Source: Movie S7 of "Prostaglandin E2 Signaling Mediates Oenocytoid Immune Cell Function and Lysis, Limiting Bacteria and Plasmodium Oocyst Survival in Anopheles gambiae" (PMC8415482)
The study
The authors describe a PGE2 receptor (AgPGE2R) in the malaria mosquito Anopheles gambiae and test what PGE2 and this receptor do in blood cells (hemocytes), especially oenocytoids, a non-phagocytic type associated with prophenoloxidase production.

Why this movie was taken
It is the buffer control for the receptor-silenced condition. Hemolymph was perfused from adult females injected four days earlier with double-stranded RNA against AgPGE2R, placed on a slide, mixed with 1xPBS (the methods give 0.4% ethanol in PBS as the control), sealed under a coverslip and filmed live on a Nikon 50i microscope. Companion movies use 2 µM PGE2 and GFP-silenced mosquitoes. Single panel, apparently transmitted light, with no fluorescent marker described. A title card comes first; it calls the filmed cell an oenocytoid. Playback is accelerated; a printed clock reads 00:10:40 (about 10 min 40 s) at the end. Scale bar 10 µm.

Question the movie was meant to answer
What, if anything, happens to the appearance of an oenocytoid from a receptor-silenced mosquito over this period in buffer alone?

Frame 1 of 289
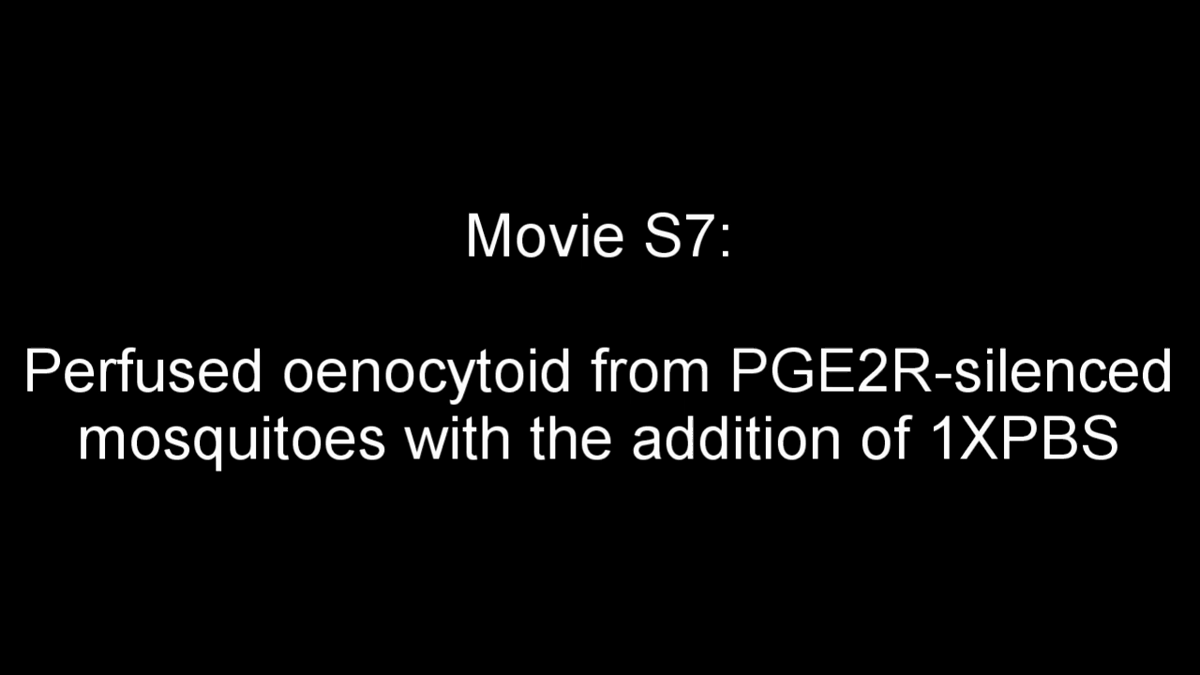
The oenocytoid is a blood cell that circulates in the mosquito's open body cavity. Unlike granulocytes, it does not engulf particles; it is associated with making prophenoloxidase, the inactive precursor of the enzyme that drives melanin formation against wounds and parasites. In other insects, such as the moth *Spodoptera exigua*, PGE2 acting through a G protein-coupled receptor makes oenocytoids rupture and release this proenzyme, which lacks a conventional secretion signal. Whether *Anopheles* oenocytoids respond in a similar way is what the companion PGE2 movies can test.

Here the cell comes from a female given dsRNA against AgPGE2R four days earlier, so receptor transcript, and probably receptor protein, should be reduced, though not necessarily absent. It receives buffer without added PGE2. Any swelling, blebbing or lysis would therefore point to handling, osmotic or coverslip stress, or spontaneous breakdown, rather than the added ligand; an intact cell would show that silencing and buffer together are tolerated over about ten minutes.

The cell's state cannot yet be judged, because this frame is only the title card, naming a perfused oenocytoid from PGE2R-silenced mosquitoes in 1xPBS. Its outline, nucleus and cytoplasmic texture in the first live frames will be the baseline.

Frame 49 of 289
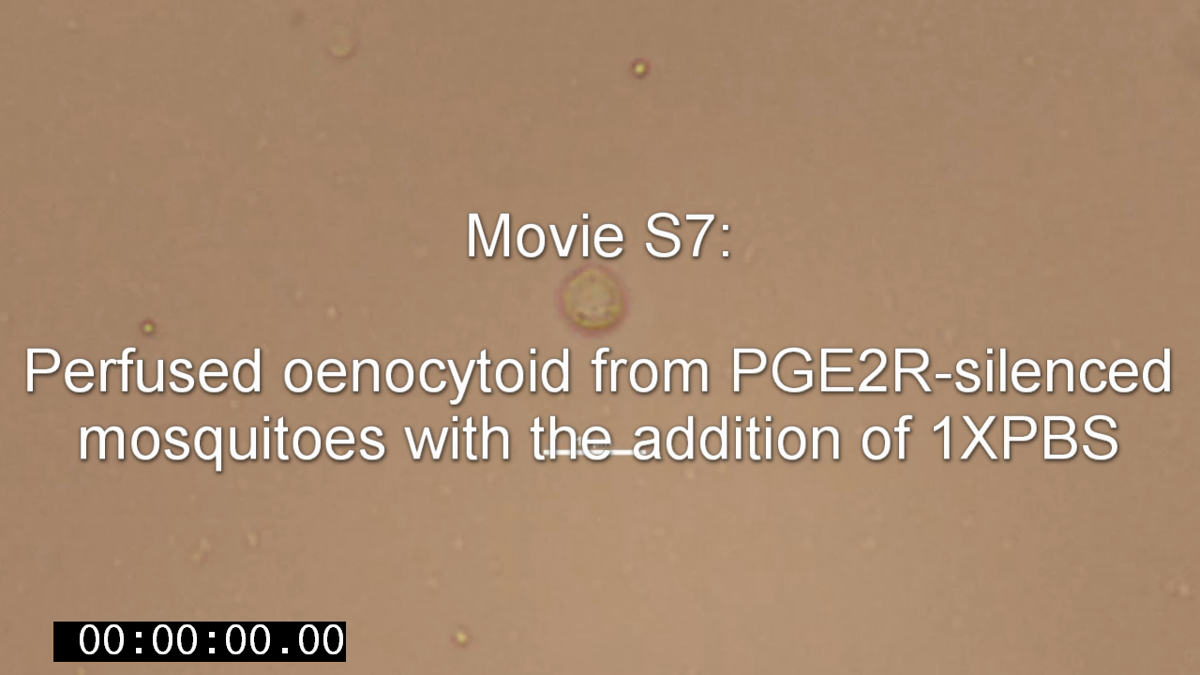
The oenocytoid starts the recording rounded and apparently intact, so its membrane has so far survived perfusion, mixing with PBS and sealing under the coverslip. At clock zero it has a continuous rim and measures roughly 6 µm across against the 10 µm bar, with no blebs, ruptured edge or spilled contents. It also has no lamella or filopodia, which fits a weakly adherent oenocytoid better than a granulocyte, a type that typically spreads on glass. Shape alone cannot confirm the identity, though.

A broad, paler interior is probably the nucleus, surrounded by a narrow band of cytoplasm. A few darker inclusions lie near one edge, but without a label neither the nucleus nor any proenzyme store can be confirmed.

This is the baseline rather than a response, since the title is only now giving way to the live image. Clock zero may also fall somewhat after the buffer was added, so any very early reaction would be missed.

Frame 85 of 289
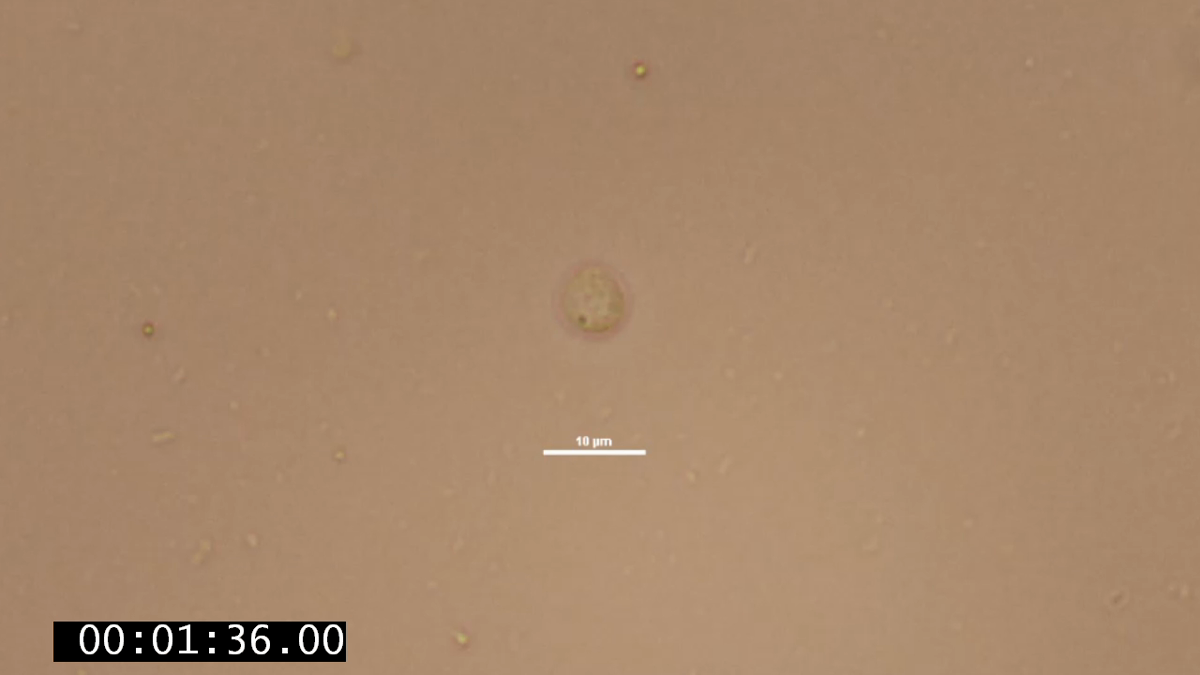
The oenocytoid stays intact through the first 96 seconds in buffer, but it is not holding its size exactly: its outline widens slowly, from about 6.3 to 6.6 µm. It stays round and in place, with no blebs, spreading or material leaving it. If it remains roughly spherical, that is a gain of perhaps 15% in volume, as slow water entry would produce. A cell settling and flattening on the glass would also widen, and focus may contribute a little, so swelling is only the likeliest reading. Slow leakage of soluble protein would be invisible without a label.

The cell keeps its sharp rim until 93 seconds; at 96 seconds the rim is fainter, and the interior looks grainy with one distinct dark inclusion near the edge. Free particles elsewhere sharpen or shrink at the same step, so this abrupt change is a focus shift and should not be read as membrane loss or degranulation. The inclusion lies close to a dark one seen at clock zero, so it is probably the same granule or vacuole at a new depth. Because the paler centre no longer has a clear boundary, my earlier reading of it as the nucleus is less secure.

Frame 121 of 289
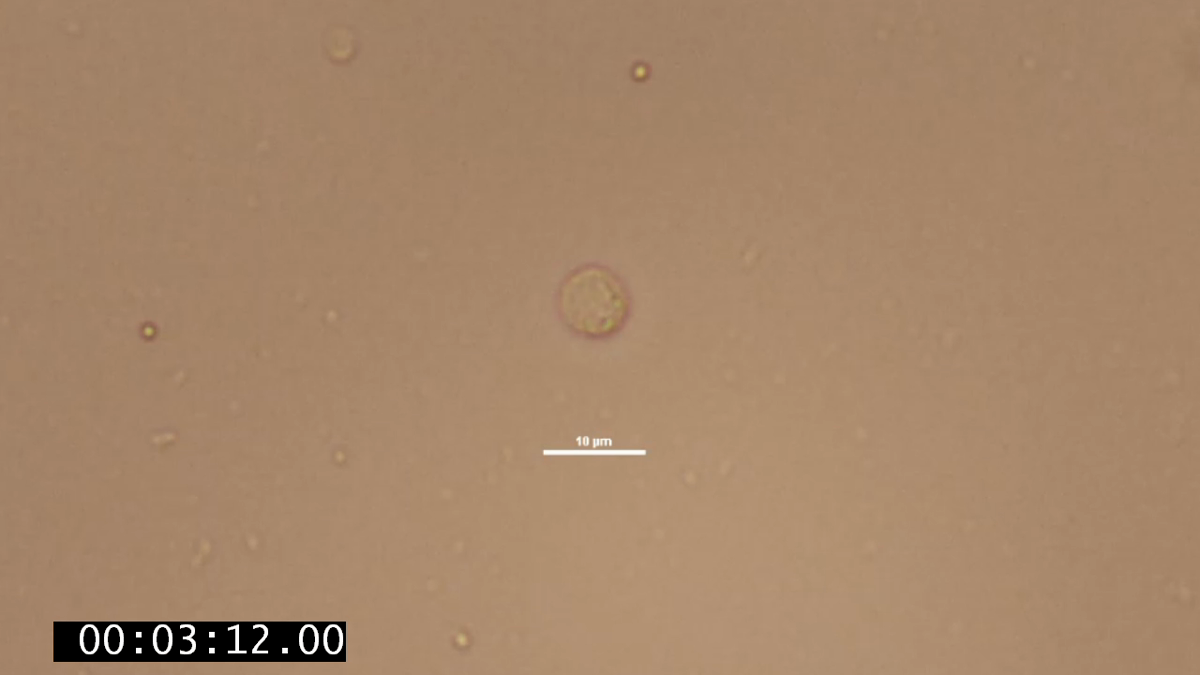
The oenocytoid is still intact at 3 min 12 s, but it continues to enlarge slowly: its outline is now about 6.9 µm across, up from about 6.6 µm before the 96-second focus shift and 6.3 µm at the start. It stays round and in place, without blebs, spreading or visible discharge. The nearby particles now look about as sharp as they did at clock zero, so focus does not account for the increase. Gradual water uptake in buffer is the simplest explanation, and would mean roughly 30% more volume than at the start if the cell is a sphere; flattening onto the glass would also fit. The rim is less contrasty than in the first minute and a half, which either process could cause.

The continuous rim returns within about 3 seconds of the faint frame at 96 seconds, along with the halos of the free particles, which supports the focus explanation for that frame and argues against membrane damage. The cytoplasm remains grainy, with small inclusions along one side; the single dark inclusion is no longer distinct, which probably reflects depth rather than granule release. Receptor silencing plus buffer has not led to lysis so far, but this says nothing yet about the cell's response to PGE2.

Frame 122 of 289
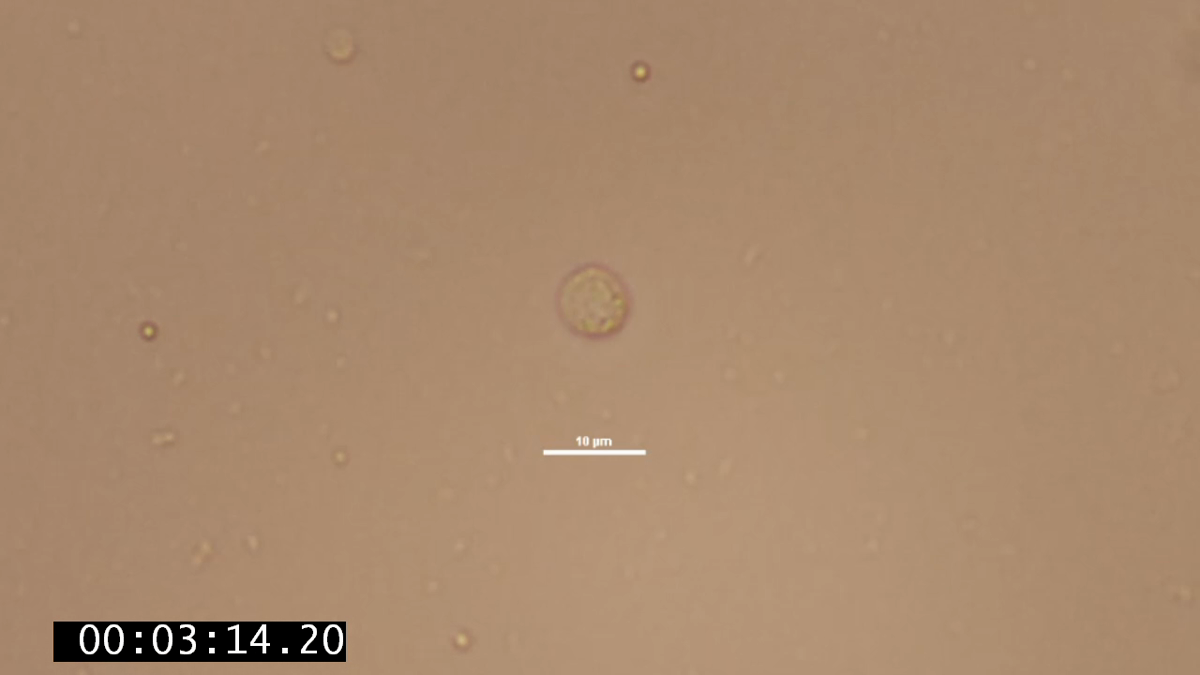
The oenocytoid did not visibly change over these two to three seconds. It remains round, about 7 µm across, with a continuous rim and no bleb or discharged material, so its membrane still appears to be holding in PBS. The small inclusions along one side look slightly less distinct, but they stay in the same part of the cell. Faint particles in the surrounding fluid also change in clarity at the same step, so a slight shift in focus or image noise is more likely than granule movement or release.

This short interval mainly argues against an abrupt rupture at this point. It cannot exclude slow leakage of soluble protein, and it adds nothing about whether receptor silencing changes the cell's response to PGE2.

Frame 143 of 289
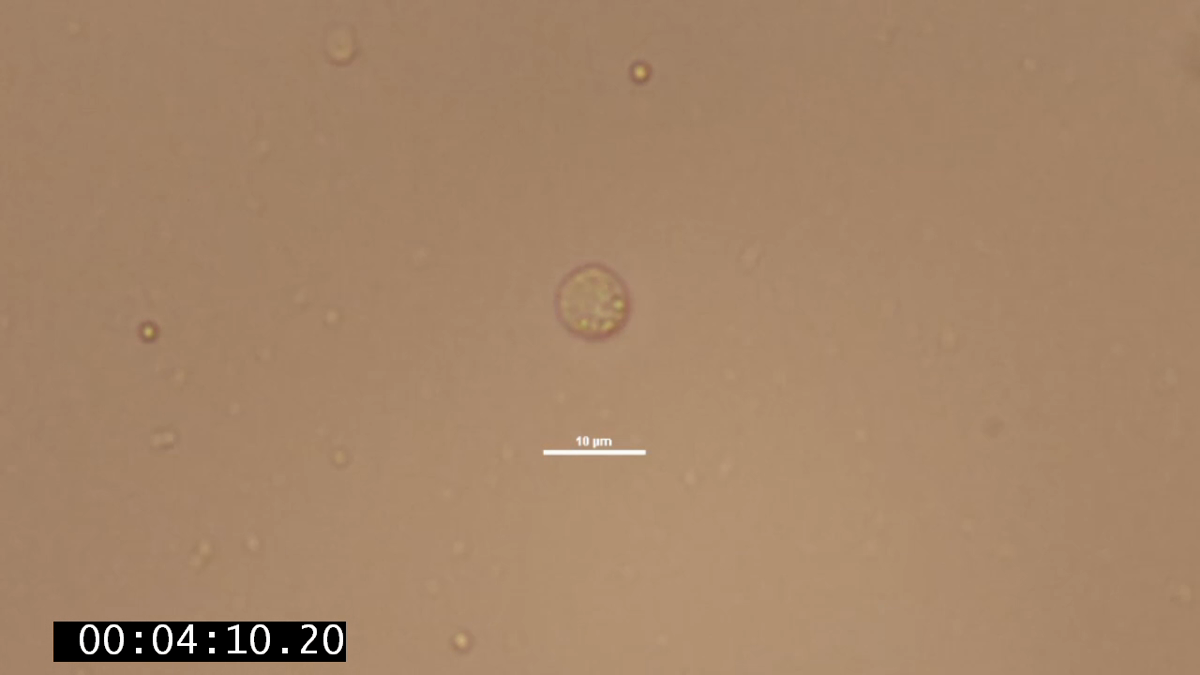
The oenocytoid remains intact through 4 min 10 s in buffer, so its membrane has not given way in another minute. It stays round and in place at about 7 µm across, with a continuous rim and no bleb, gap or visible discharge. Its outline has widened steadily since the start, from about 6.3 µm, but the gain over this minute is less than 0.1 µm, so whatever is enlarging the cell, probably water entry or slow flattening on the glass, is now running more slowly.

The small inclusions along one side now look bright rather than dark, a change that appears within the first 10 to 20 seconds and then persists. Refractile granules or vacuoles can reverse contrast with a small focus shift, and fainter particles in the fluid soften too. The inclusions stay on the same side of the cell, so this is weak evidence for new granule formation or maturation, and gives no sign of release. Their contents remain unknown without a label.

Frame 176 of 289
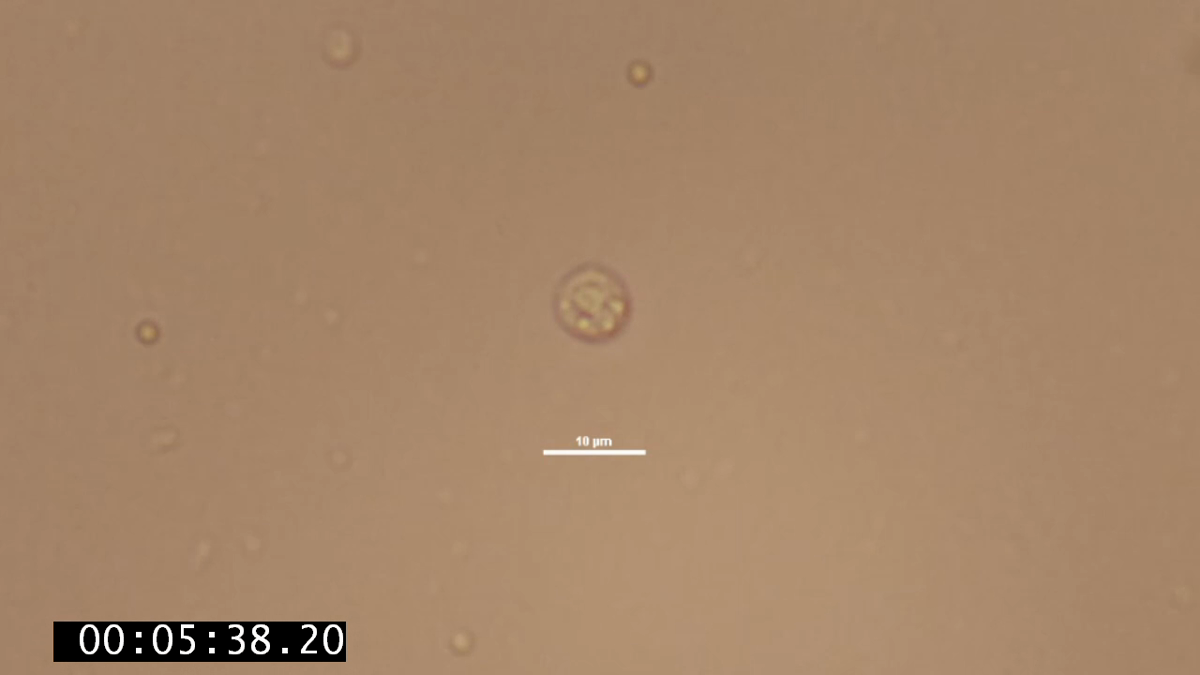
The oenocytoid is still intact at 5 min 38 s, so buffer alone has not triggered lysis or visible discharge in this receptor-silenced cell. It remains round, in place and about 7.1 µm across, with a continuous rim and no bleb. It has widened by only about 0.1 µm since 4 min 10 s, so the enlargement seen earlier has slowed but cannot be said to have stopped. The rim thins briefly around 4 min 21 s to 4 min 26 s and is back by 4 min 29 s, as free particles sharpen and then blur, so this is again focus rather than membrane damage.

The interior now looks coarser, with fewer, larger bright patches separated by darker gaps instead of many fine grains. The pattern strengthens gradually after about 4 min 30 s, while the particles blur, and three patches dominate it. They sit where three bright inclusions already lay at 4 min 10 s, so they are probably the same granules or vacuoles made larger by blur, rather than products of fusion, although some rearrangement of the cytoplasm is possible. They stay inside the rim, so there is no sign that the cell is releasing them.

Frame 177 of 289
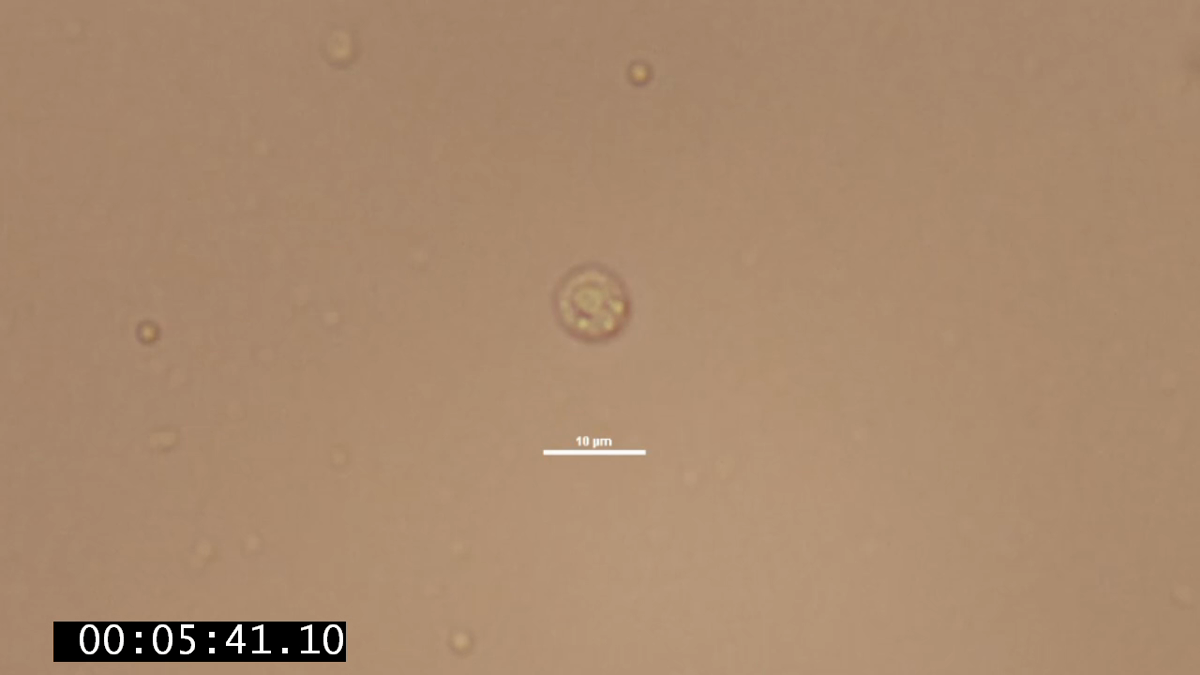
The oenocytoid did not visibly change over these three seconds: it stays round, in place and about 7 µm across, with a continuous rim and no bleb or material leaving it, so its membrane still appears to be holding in buffer.

The coarse interior persists. The brightest patches keep their places along the same side of the cell, which suggests that they are real refractile bodies, perhaps granules or vacuoles, rather than noise. A rounded central area now looks slightly better set off by a darker arc. It could be the nucleus or a large vacuole, but a difference this small between neighbouring frames may be only focus or image noise, and it does not show that contents have moved or fused. The interval argues only against sudden rupture or discharge at this moment.

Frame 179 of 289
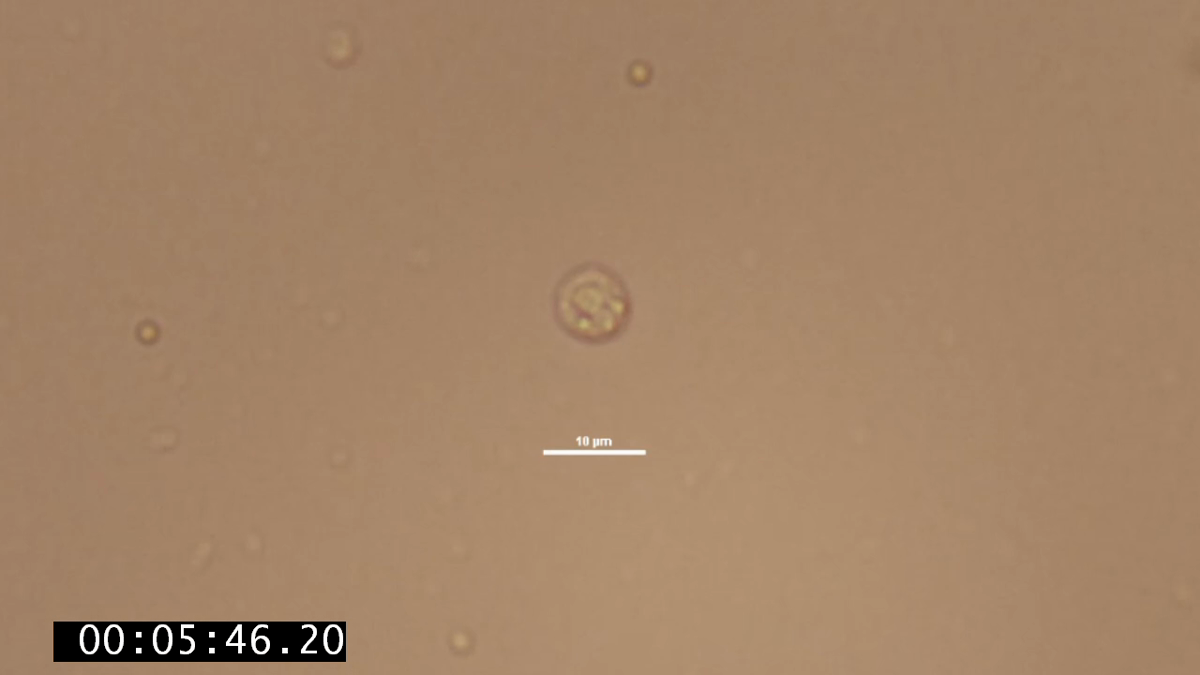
The oenocytoid did not visibly change over these five seconds. It remains round, in place and a little over 7 µm across, with a continuous rim and no bleb or material leaving it, so its membrane still appears to be holding in buffer.

The rounded central area and the darker arc beside it persist in the same place, as do the brightest bodies along one side. That makes random noise a less likely explanation for the central area than I suggested last time. It is probably a real compartment, either the nucleus or a large vacuole, although a steady focus would also preserve an optical pattern and there is no label to tell them apart. The bright bodies neither merge nor move toward the rim, so this interval gives no support to active vacuole fusion or granule release, though five seconds is too short to exclude slow rearrangement.

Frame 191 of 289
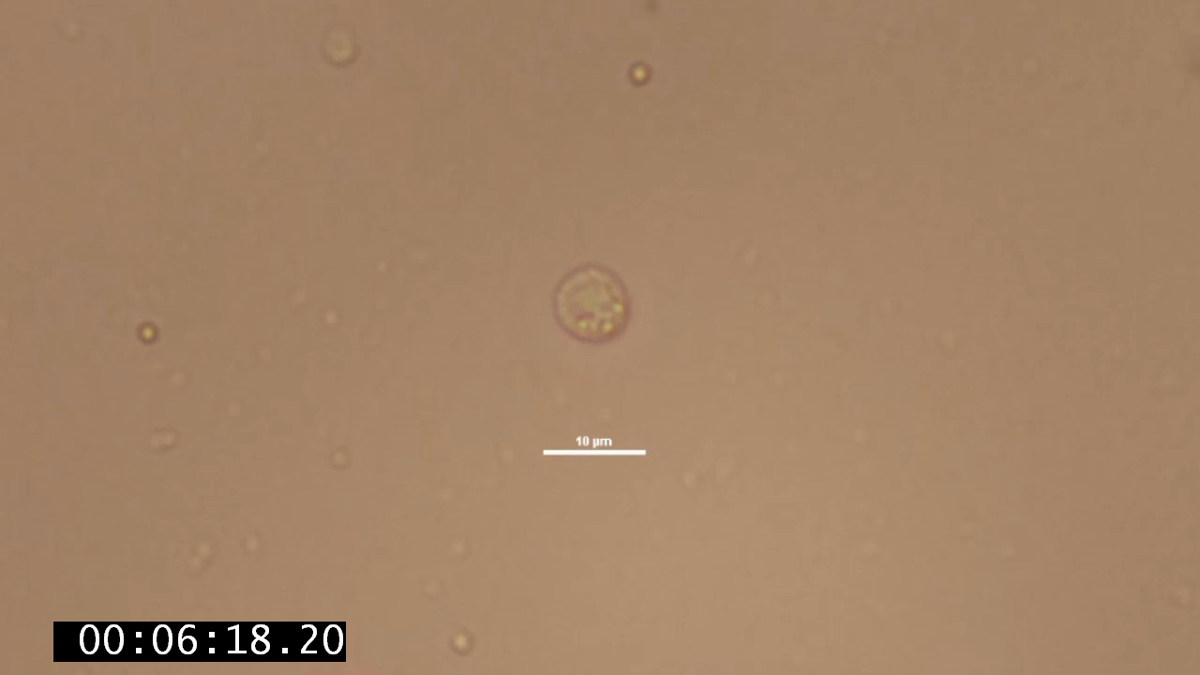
The oenocytoid is still intact at 6 min 18 s, so buffer alone has not provoked lysis or visible discharge. It stays round and in place, with a continuous rim and no bleb, but it measures about 7.2 µm across against 7.1 µm at 5 min 46 s. The change is small, yet it comes while the image sharpens, so blur is not what widens the outline. The slow enlargement therefore seems to be continuing.

The interior changes from coarse patches to finer, separate bright bodies between 5 min 57 s and 6 min 2 s, then holds that pattern. Free particles across the field sharpen at the same step, and more faint ones become visible, far from the cell as well as near it. Refocusing therefore explains both changes better than vacuoles splitting or material being released.

This argues against vacuoles enlarging or fusing: the coarse look was probably mostly blur. The central area and its dark arc have also faded, so I was too confident in calling them a real compartment. The bright bodies remain clustered on the same side, consistent with retained granules or vacuoles.

